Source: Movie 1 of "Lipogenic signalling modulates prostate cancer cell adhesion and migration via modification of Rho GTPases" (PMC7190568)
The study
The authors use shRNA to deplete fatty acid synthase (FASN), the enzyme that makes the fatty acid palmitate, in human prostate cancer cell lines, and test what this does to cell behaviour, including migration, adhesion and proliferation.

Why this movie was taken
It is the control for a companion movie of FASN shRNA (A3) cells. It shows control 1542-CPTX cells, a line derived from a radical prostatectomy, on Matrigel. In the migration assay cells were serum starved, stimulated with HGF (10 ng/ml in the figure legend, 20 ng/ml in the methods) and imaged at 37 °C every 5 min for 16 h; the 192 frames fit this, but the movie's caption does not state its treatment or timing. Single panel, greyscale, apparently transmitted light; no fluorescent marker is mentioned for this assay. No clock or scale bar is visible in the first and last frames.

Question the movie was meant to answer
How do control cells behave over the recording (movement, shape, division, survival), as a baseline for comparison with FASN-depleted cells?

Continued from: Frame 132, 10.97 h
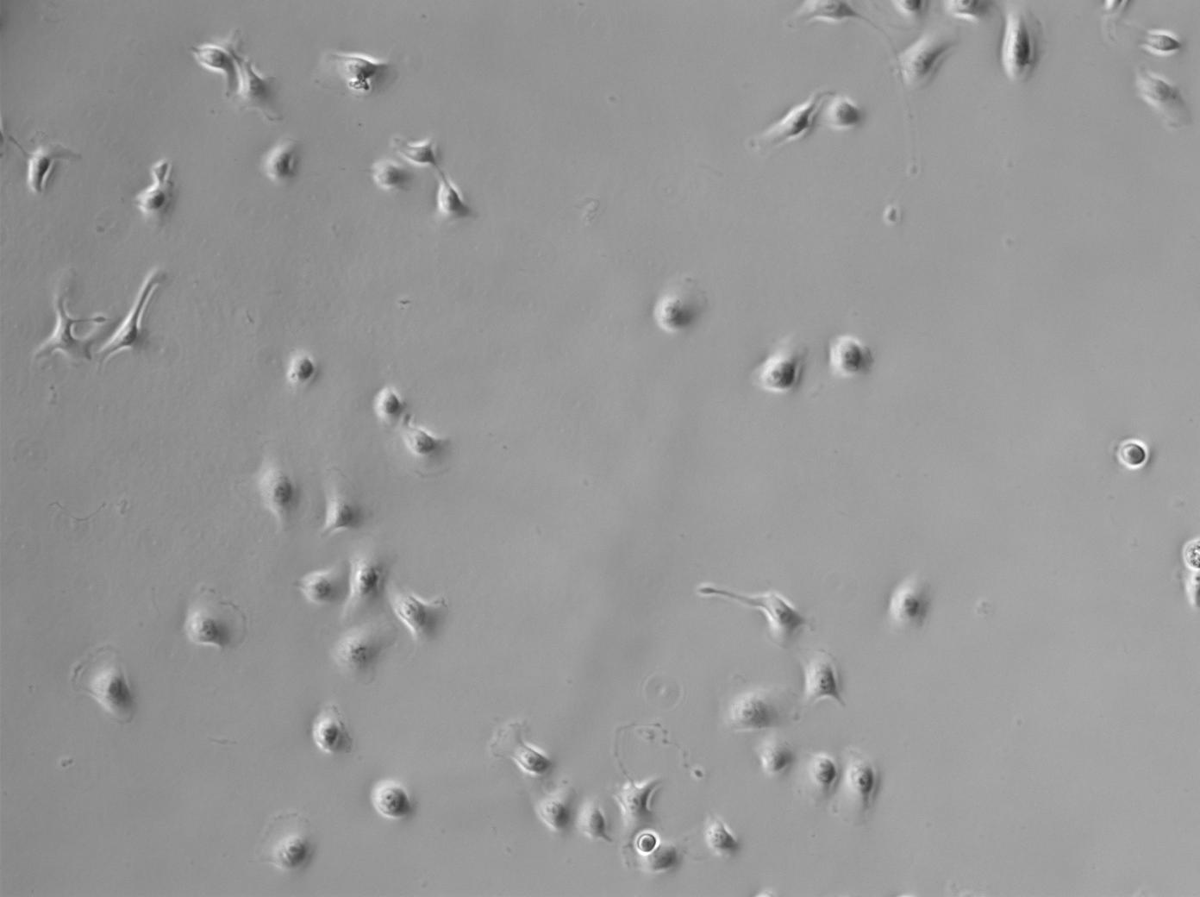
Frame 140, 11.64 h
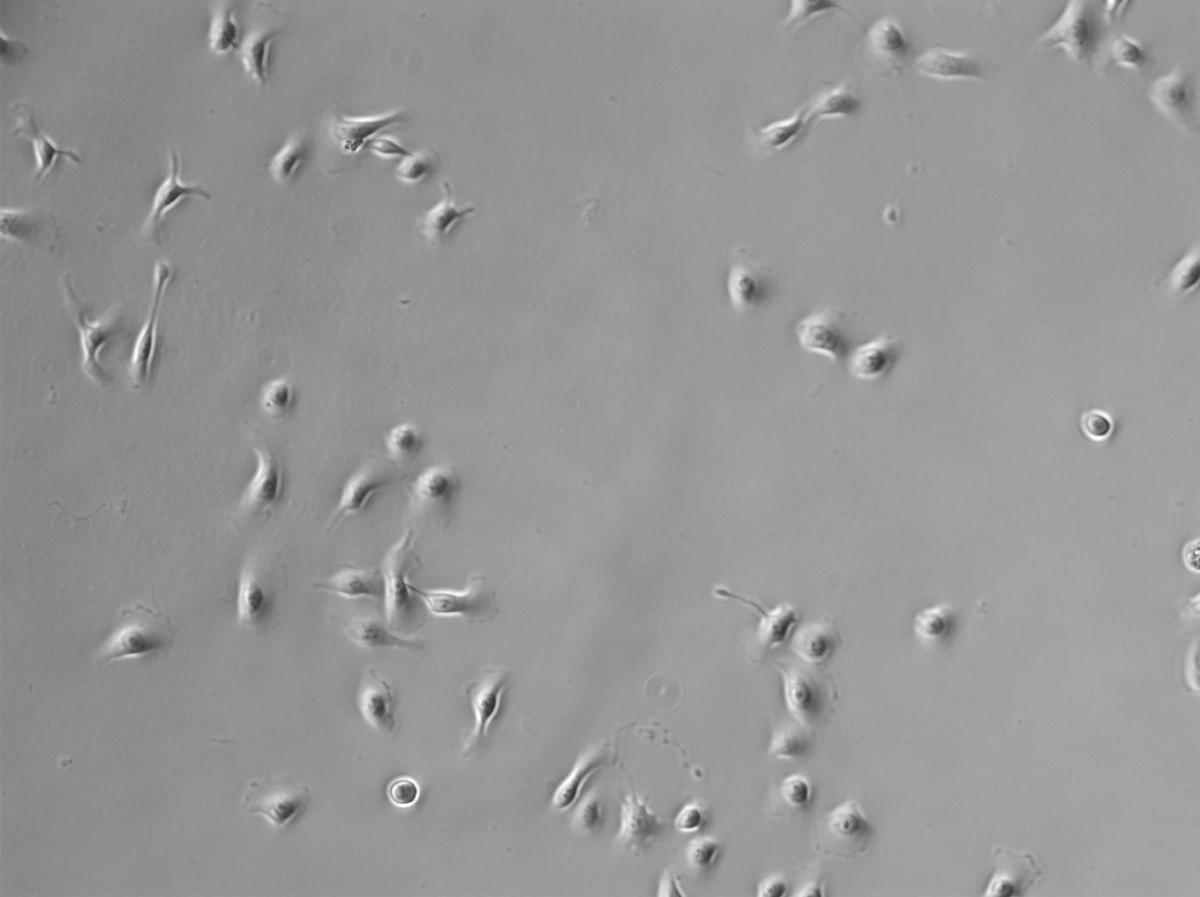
Traction, rather than bulk displacement, dominates the left-hand group. Its four central cells lengthen in different directions while their bodies stay together, and the right-hand one keeps a thin process on its central neighbour as its lamella extends outward. Protrusion away from contacts suggests contact inhibition of locomotion, though these contacts now outlast most earlier ones. Just beyond the group, another cell's ruffled left margin narrows into an arm, then trails as a tail while the cell moves up as a spindle, so front and rear were reassigned within about half an hour.

One cell below the group becomes a sphere between 11.23 and 11.39 h, probably entering mitosis. The right-edge sphere instead elongates by 11.31 h and rounds again by 11.56 h, one more reversible loss of spreading.

The bottom round daughter loses its full bright rim and separates from its sister but stays compact, consistent with partial re-adhesion. The upper-left sisters' thin connection is gone by 11.39 h. No death is evident.

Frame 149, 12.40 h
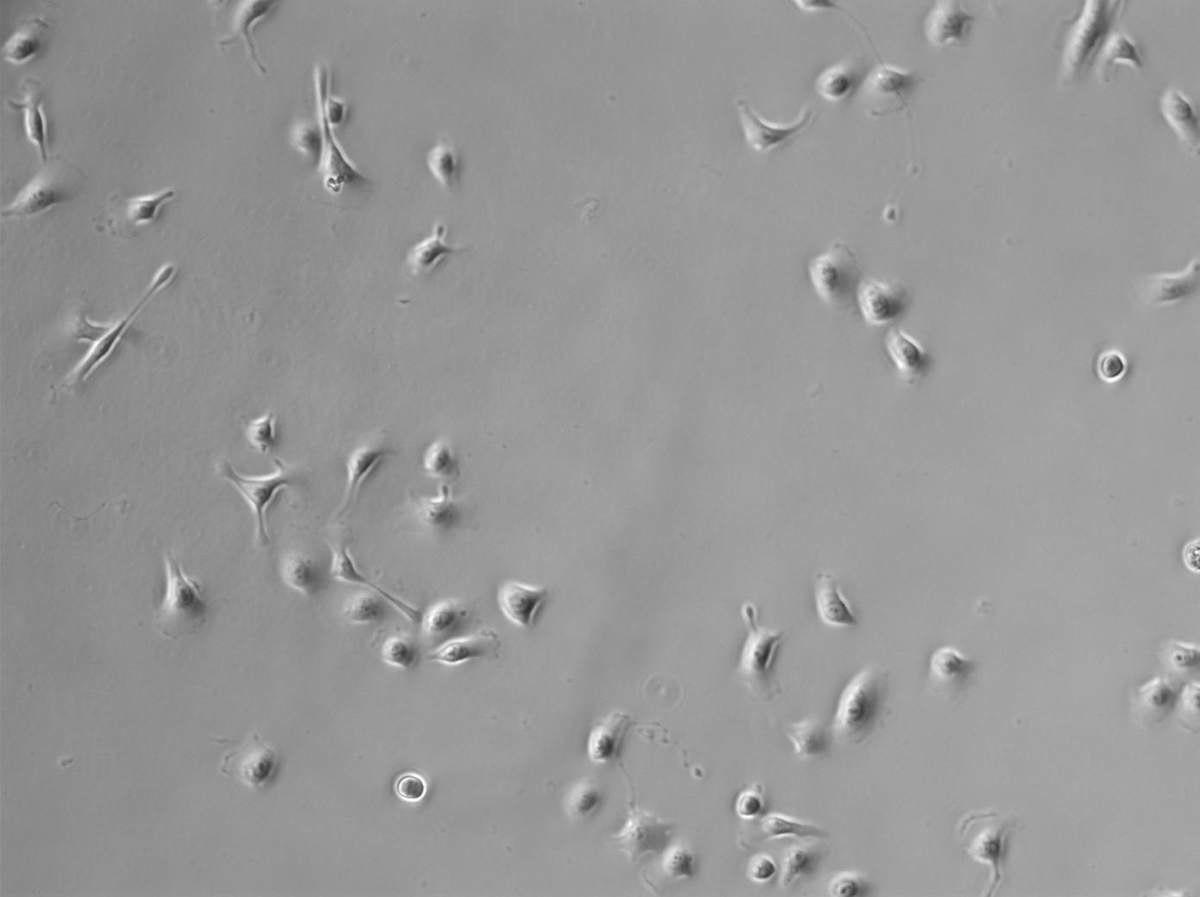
The left-hand group now pulls apart as traction overcomes its contacts, so these links, though longer-lived than most, are not stable junctions. The right-hand cell's process stretches by 11.90 h and is gone by 12.06 h; the freed cell compacts and crawls outward. Its left-hand neighbour instead draws a long, thin process from the central cell, still touching at 12.40 h, probably under actomyosin tension along a clinging adhesion.

The spindle below shows fast rear release: it advances with a long tail at 12.06 h, is compact by 12.15 h, then spreads sideways beside the group. Contact does not always repel: right of centre, one cell elongates toward a touching pair, then joins them in a short chain.

Both refractile spheres remain undivided. The one below the group has stayed nearly in place for an hour, still compatible with mitosis; the right-hand one shifts more than its own diameter while round, suggesting loose attachment or amoeboid movement. No new division or death is clear.

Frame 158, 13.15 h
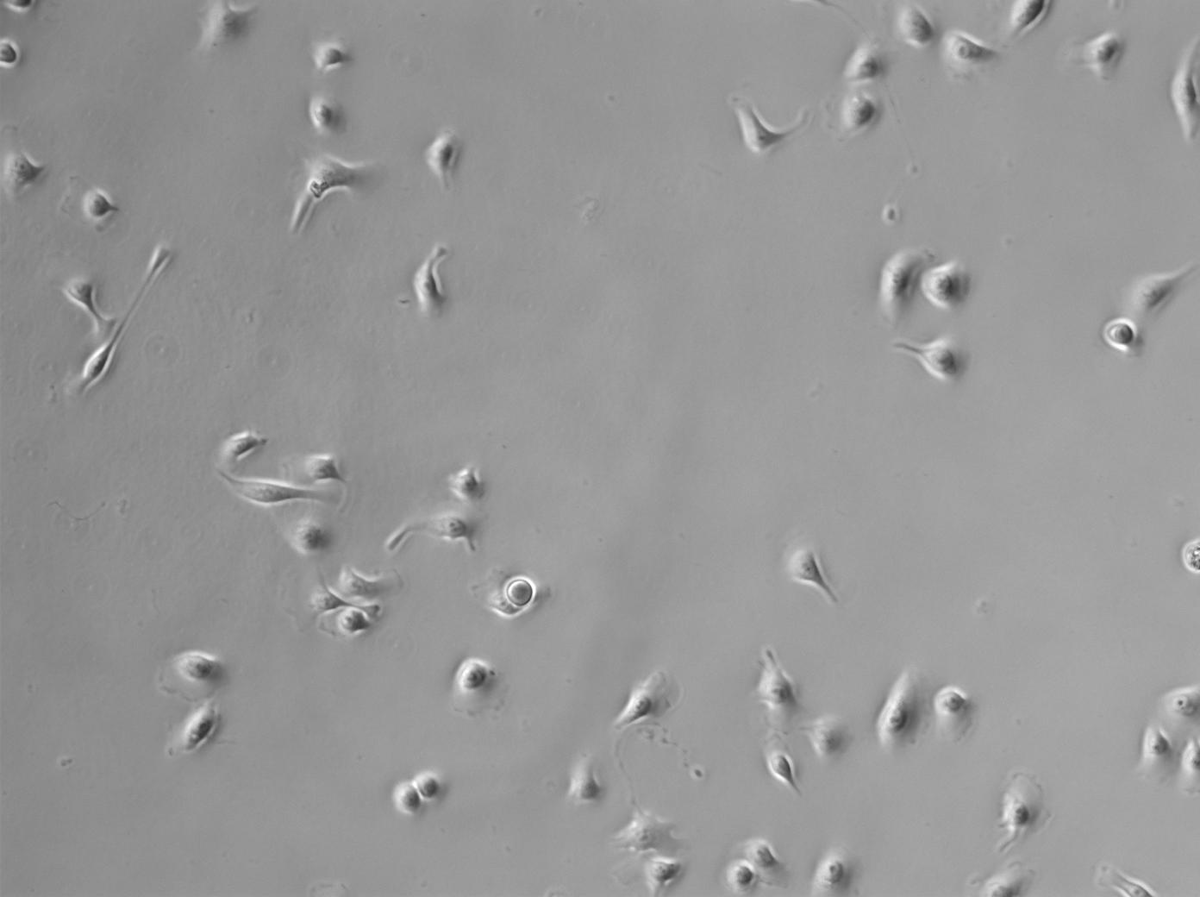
The left-hand group keeps cycling through division, traction and detachment. The sphere below it was mitotic: it becomes a doublet between 12.57 and 12.65 h, about 75 minutes after rounding, and both daughters lose refractility by 13.15 h, consistent with early re-spreading. The cell freed earlier on the group's right now rounds by 12.57 h and stays spherical, probably entering mitosis. A neighbour crawls up to it and lies against or beneath it by 13.07 h, so contact does not force that cell to turn away.

The link from the left-hand cell to the central cell is lost and the central cell leaves. The three cells remaining on the left draw in long arms between 12.90 and 13.07 h and cluster together, probably by actomyosin retraction once distal adhesions fail. Above them, the star-shaped cell converts to a spindle touching its neighbour.

The upper trio separates, and the chain right of centre loses one member, again showing transient cohesion. The right-hand sphere remains undivided and now touches a spindle cell. No death is clear.

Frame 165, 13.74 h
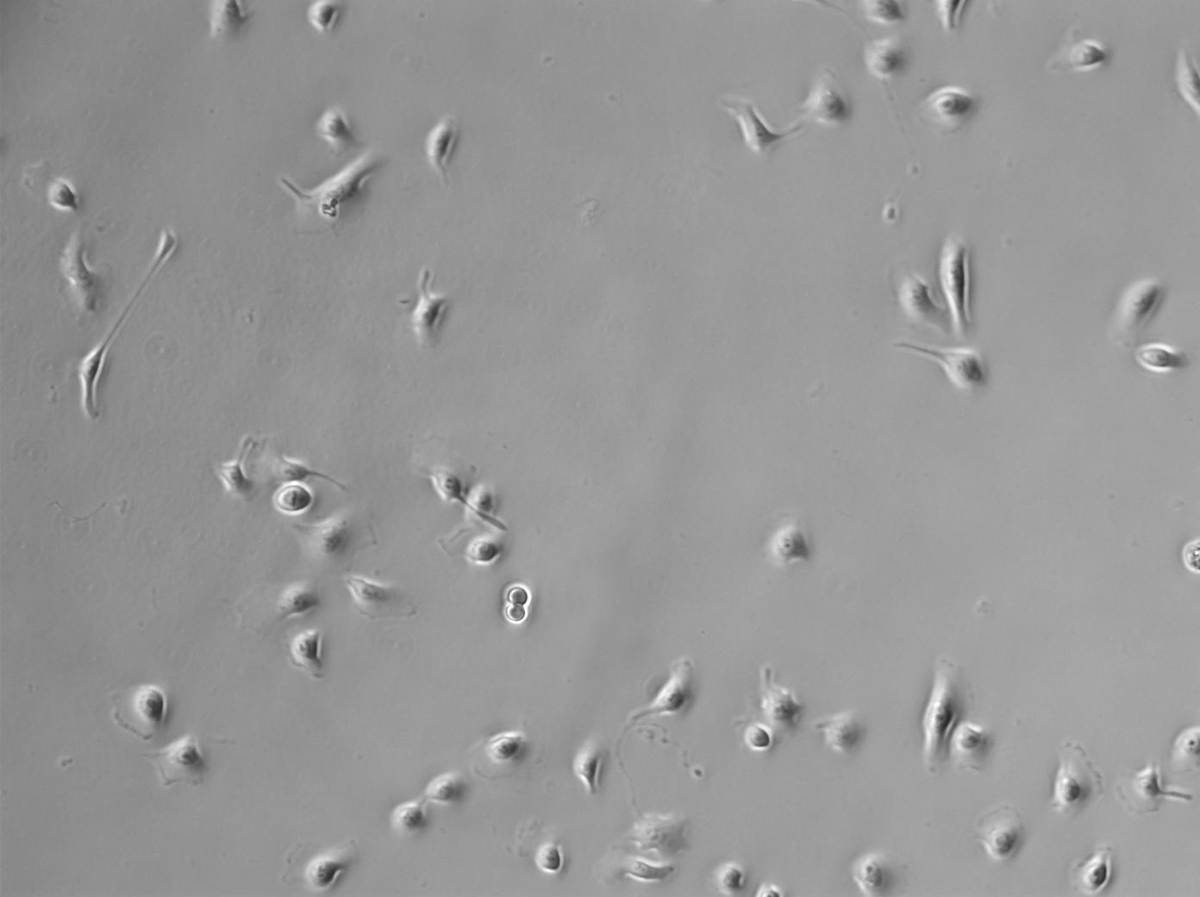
The left-hand group is completing one division while another probably begins. The sphere on its right was mitotic: it splits between 13.32 and 13.40 h, about 50 minutes after rounding. The doublet pivots while its daughters stay round, suggesting weak re-anchorage. The neighbour lying against or beneath it slips out after 13.40 h and crawls to the pair above, so it can move past a dividing cell.

In the upper part of the group, a long spindle retracts its ends by 13.40 h and becomes a sphere by 13.74 h, probably as adhesions disassemble and cortical tension rises. A lower-right cell also rounds by 13.40 h; its fate is open. The right-hand sphere instead elongates from about 13.57 h, again favouring reversible loss of spreading.

The daughters born near 12.6 h spread and move apart, joined by a thin link. The three clustered cells separate, one behind a broad lamella. No death is clear.

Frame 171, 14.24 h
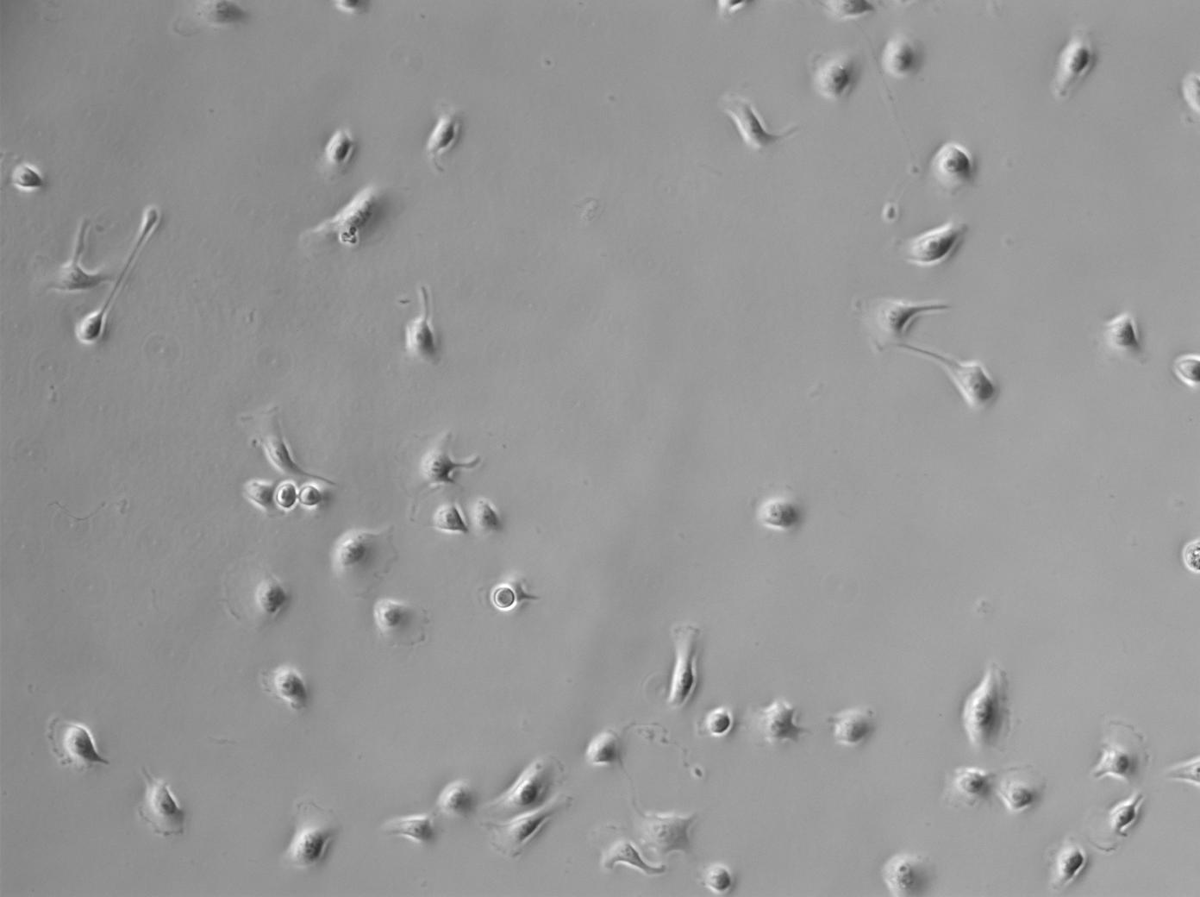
The last probable mitosis flagged in the left-hand group was real. Its upper sphere is single at 14.07 h, a doublet at 14.16 h and two clearly separating daughters by 14.24 h, beside neighbours that stay spread. The daughters born near 13.4 h now re-adhere unequally: from about 13.91 h one flattens and sends out a pointed protrusion, while its sister stays round against or on top of it. This repeats the earlier lag, probably set by access to matrix.

Just above them, a cell releases its long process from across its neighbour, draws it into a short arm by 14.16 h and parts from both neighbours, probably by actomyosin retraction after the tip lets go. In the upper-right trio, the tall spindle shortens and glides away, while the other two stay linked by a thin process. Contact can also persist: two bottom cells converge and align side by side.

A small refractile cell right of centre moves away from its neighbour without dividing, more like loose attachment than mitosis. No death is clear.

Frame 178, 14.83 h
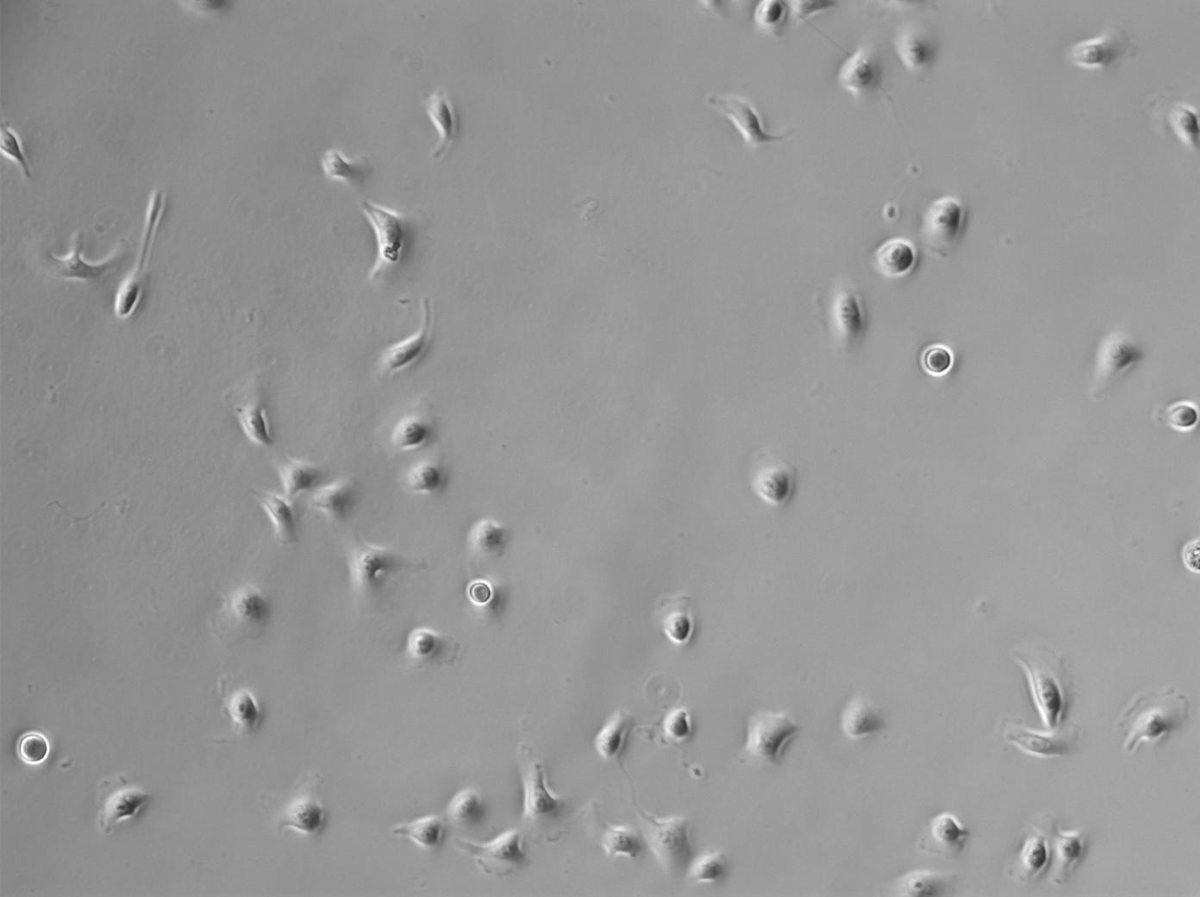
The dividing part of the left-hand group returns to crawling while three other cells round up. The daughters born near 14.16 h lose their refractile look by 14.41 h and are flattened by 14.58 h, so they re-adhere within about 25 minutes. By contrast, one daughter born near 13.4 h is still round beside its flat sister almost 90 minutes on. The spindle above the new daughters draws in its tail and separates by 14.83 h.

In the upper-right trio, the process linking the last two cells is lost between 14.41 and 14.58 h. Its owner's body shifts back along the process and becomes a sphere, probably by actomyosin contraction with mitotic entry. The trio's former tall spindle also rounds by 14.74 h, after rounding and elongating once before. A polarised lower-left cell rounds by 14.58 h. None has divided, so reversible rounding remains possible.

The small refractile cell right of centre elongates against a spindle between 14.49 and 14.74 h, then compacts again as they part, showing that it is viable but only loosely spread. The aligned bottom pair also separates, so that contact was transient. No death is clear.

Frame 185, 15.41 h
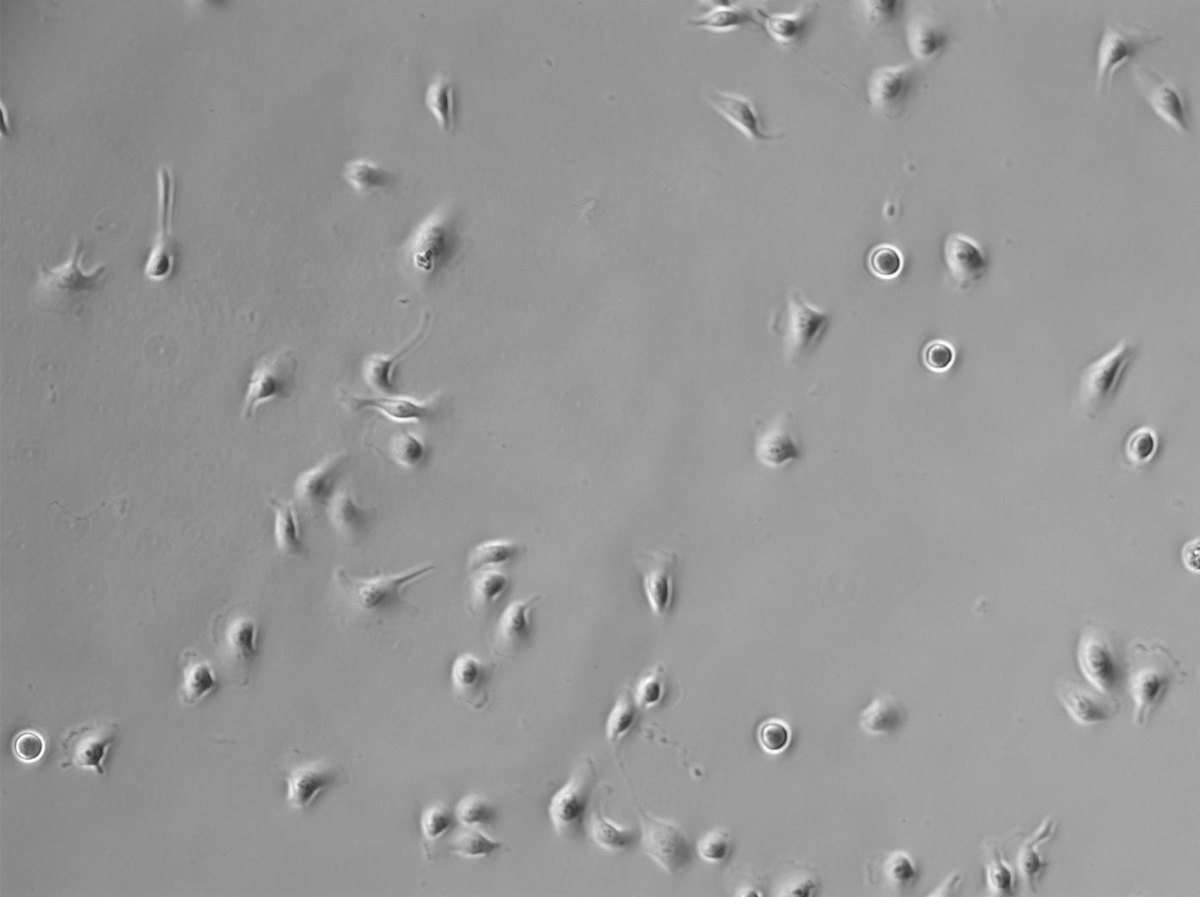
The slow daughter in the left-hand group finally re-adheres, so its delay was temporary. It stays round beside its flat sister until 15.08 h and is flattened by 15.25 h, about 1.8 h after division. A lag of well over an hour followed by spreading within 10 minutes suggests that it had to gain contact with matrix before integrin adhesions could form.

No new division is clear. Of the two rounded upper-right cells, one stays spherical in place, while the former tall spindle shifts and deforms until about 15.08 h before becoming fully spherical. These and the lower-left sphere remain compatible with mitosis. A spread cell right of centre near the bottom rounds between 15.08 and 15.25 h, probably entering mitosis. A right-hand cell instead elongates by 15.25 h and rounds again by 15.41 h, another reversible loss of spreading.

In the upper part of the left-hand group, the cell that had released its long process and a neighbour migrate up to a spindle anchored by a long tail. By 15.41 h the upper of the two has stretched sideways beneath it, perhaps steered by contact. No death is clear.

